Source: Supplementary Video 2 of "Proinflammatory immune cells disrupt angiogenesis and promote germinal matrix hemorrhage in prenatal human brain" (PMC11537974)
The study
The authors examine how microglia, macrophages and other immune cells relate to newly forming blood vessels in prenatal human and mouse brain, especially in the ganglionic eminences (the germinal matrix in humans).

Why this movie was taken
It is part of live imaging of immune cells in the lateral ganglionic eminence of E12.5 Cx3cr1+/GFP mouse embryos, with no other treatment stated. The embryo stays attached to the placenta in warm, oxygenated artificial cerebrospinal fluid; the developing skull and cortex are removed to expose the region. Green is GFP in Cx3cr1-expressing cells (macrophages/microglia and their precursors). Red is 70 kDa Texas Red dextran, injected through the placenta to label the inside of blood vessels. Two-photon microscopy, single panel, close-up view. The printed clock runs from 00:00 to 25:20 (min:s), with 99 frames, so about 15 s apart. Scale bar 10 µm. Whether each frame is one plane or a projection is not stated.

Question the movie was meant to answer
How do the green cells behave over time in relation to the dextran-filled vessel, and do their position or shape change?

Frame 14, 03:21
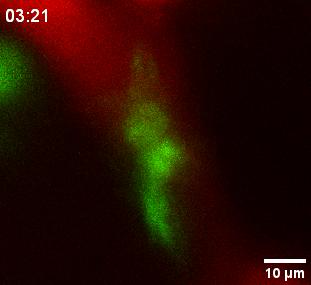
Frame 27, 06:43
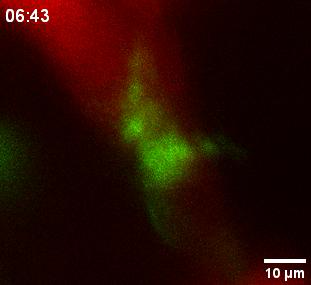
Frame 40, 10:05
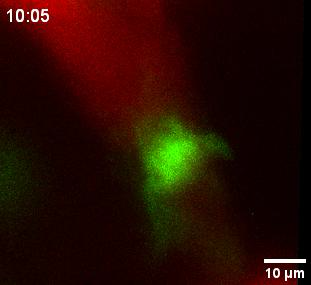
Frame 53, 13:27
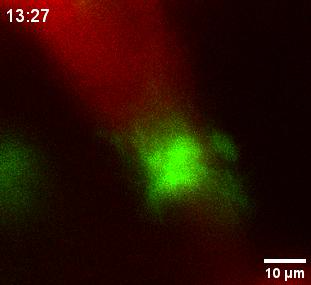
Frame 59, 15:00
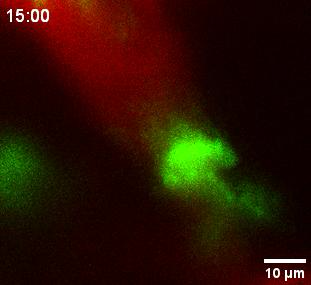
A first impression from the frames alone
The cell passes through two separate hourglass stages about 12 min apart, suggesting two successive barriers. Seen: from about 02:35 to 04:54 the cell forms two lobes. A dim, rounded upper lobe overlaps the dextran and stays in place, while a bright lower lobe swells beyond a waist. The cell then stalls with competing arms until about 15:00. A second hourglass forms at 15:31-15:46 and empties within about 30-45 s. Established: in other vessels, leukocytes leaving the blood cross the endothelium first and can then pause before passing the basement membrane and pericyte layer. Inference: the long stall could be a stop between two such layers, with the nucleus passing the second one quickly. A single obstacle tried twice, or a cell crawling around the outside, would look similar because neither wall nor depth is labelled. The unequal speeds of the two pours are not explained by the notes.

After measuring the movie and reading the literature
Cell leaving embryonic vessel: two barriers not shown
One fluorescent immune cell at an embryonic brain vessel takes on a two-lobed shape twice, about 13 minutes apart, but the film cannot show whether either waist marks a barrier, and a waist alone also appears in a neighbouring-movie cell lying beside a vessel.

The test that would decide this cannot be run. The vessel wall and nucleus are unlabelled and the depth stacks are not supplied. Everything below concerns one cell in one movie; shapes and flow are seen, barriers are inferred.

The two shapes exist. From 02:19 the cell carries a dim lobe over the dextran and a brighter lobe below it. The waist between them stays in place. In the window the first reader gave, it is shallow, mostly above 75% of the smaller lobe's width. Against my reading, it deepens around frames 25-29 to match the second waist. The two-lobed form lasts to about 07:30, not 04:54, so about 7.5 min separates its end from the second event. Within the stated window the first flow is slow and partial, so the reader's contrast in speed holds there. A faster shift of signal came earlier, in the first two minutes, before the waist, although fixed boxes also count whole-cell movement.

The stall is real: the cell slowed from about 4-8 to 1-3 µm per minute while putting out competing arms. Around 15:00 the body flowed into an arm already present. The neck widened steadily and the share of signal ahead rose from 0.19 to 0.81 in about 90 s.

Video 1 offers a limited comparison. One cell beside a vessel makes narrow necks with a lobe ahead, without visible crossing. So a waist alone does not prove a barrier. But its lobe never held more than 0.34 of the signal before shrinking again, so it is not a match for the complete second passage. Video 3 showed no such shape in 312 cell-frames. No other crossing was seen in the sampled frames, so the sequence cannot be tested for repetition.

The source paper reports this cell as crossing from lumen to outside and prints its 04:54 two-lobed frame. The side views are blurred in depth and show one spindle. The paper also describes endothelium lacking definitive basement membrane in the neighbouring medial eminence, which weakens a second layer without excluding it. Adult venule studies document pauses of 20-30 min between layers, but in inflamed, mature vessels.

My reading is at most one wall crossing, about 0.7. Two successive barriers remain possible, about 0.15. What is left beyond the paper is the timing in a single cell. The rising total signal and the jump at frame 66 further limit what depth can be read.

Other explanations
1. Two successive layers. For: steady first waist that deepens by frames 25-29, roughly 6 min stall, complete second passage near the dextran edge, known two-step exit in adult venules. Against: early waist shallow, reported lack of definitive basement membrane, no wall marker, n = 1. About 0.15.
2. One wall tried twice, or one long crossing, with the late flow as detachment. For: the authors' orthogonal views. Against: waists 18-19 µm apart in projection. About 0.45.
3. Crawling outside the vessel throughout. For: lumen position rests on XZ views strongly blurred in depth; no dark shadow in dextran, though green-to-red bleed would hide one. Against: the authors' reading of their volumes. About 0.25.
4. Two overlapping cells early. Against: total steady while lobes exchange signal and fuse by frame 33. Under 0.05.
5. Focus change imitating flow. Summed signal is nearly constant during each transfer, so not the main cause, but it changes between them. About 0.1.

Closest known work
Nearest: PMC11537974 (opened). Same cell, crossing reported and 04:54 shape printed. Left as new: only the timing (two waists, roughly 6 min stall, 90 s final passage) in that one cell.
PMC2365375 (opened): hamster venule neutrophils pass the endothelium, stay more than 30 min in the wall, then pass basement membrane. Same pause idea; different cell, age and stimulus, with electron microscopy.
PMC6456621 (opened): adult mouse neutrophils, entry and exit hotspots, more than 20 min between layers; inflamed mature vessels.
PMC7662115 (opened): introduction cites myeloid dwell at the endothelial basement membrane; CX3CR1-GFP monocytes, adult cremaster.
PMC5758709 (opened): CX3CR1+ pre-macrophages travel by blood, one shown attaching in E10.5 head; passages read show no staged wall crossing.
PMC3448630, PMC9672103, PMC10431918, PMC13694715 (not opened, abstracts only): pericyte-gap passage and late detachment of leukocytes.

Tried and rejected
Image drift: in-plane shift under 2 px before frame 66. Left-side cell as the lower lobe: separate. Two-cell overlap: exchange and fusion argue against it. Dextran shadow as a lumen test: rejected, red rises within bright green. My first claim that the waist is shallow throughout was wrong: relative thresholds show it deepening at frames 25-29. My first claim that the Video 1 cell fills its leading lobe was also wrong: its share ahead peaks at 0.34 and falls. Whole-cell axis gave no width minimum before frame 24, so the lobe-joining line was used. The lobe detector also flags thin arms.

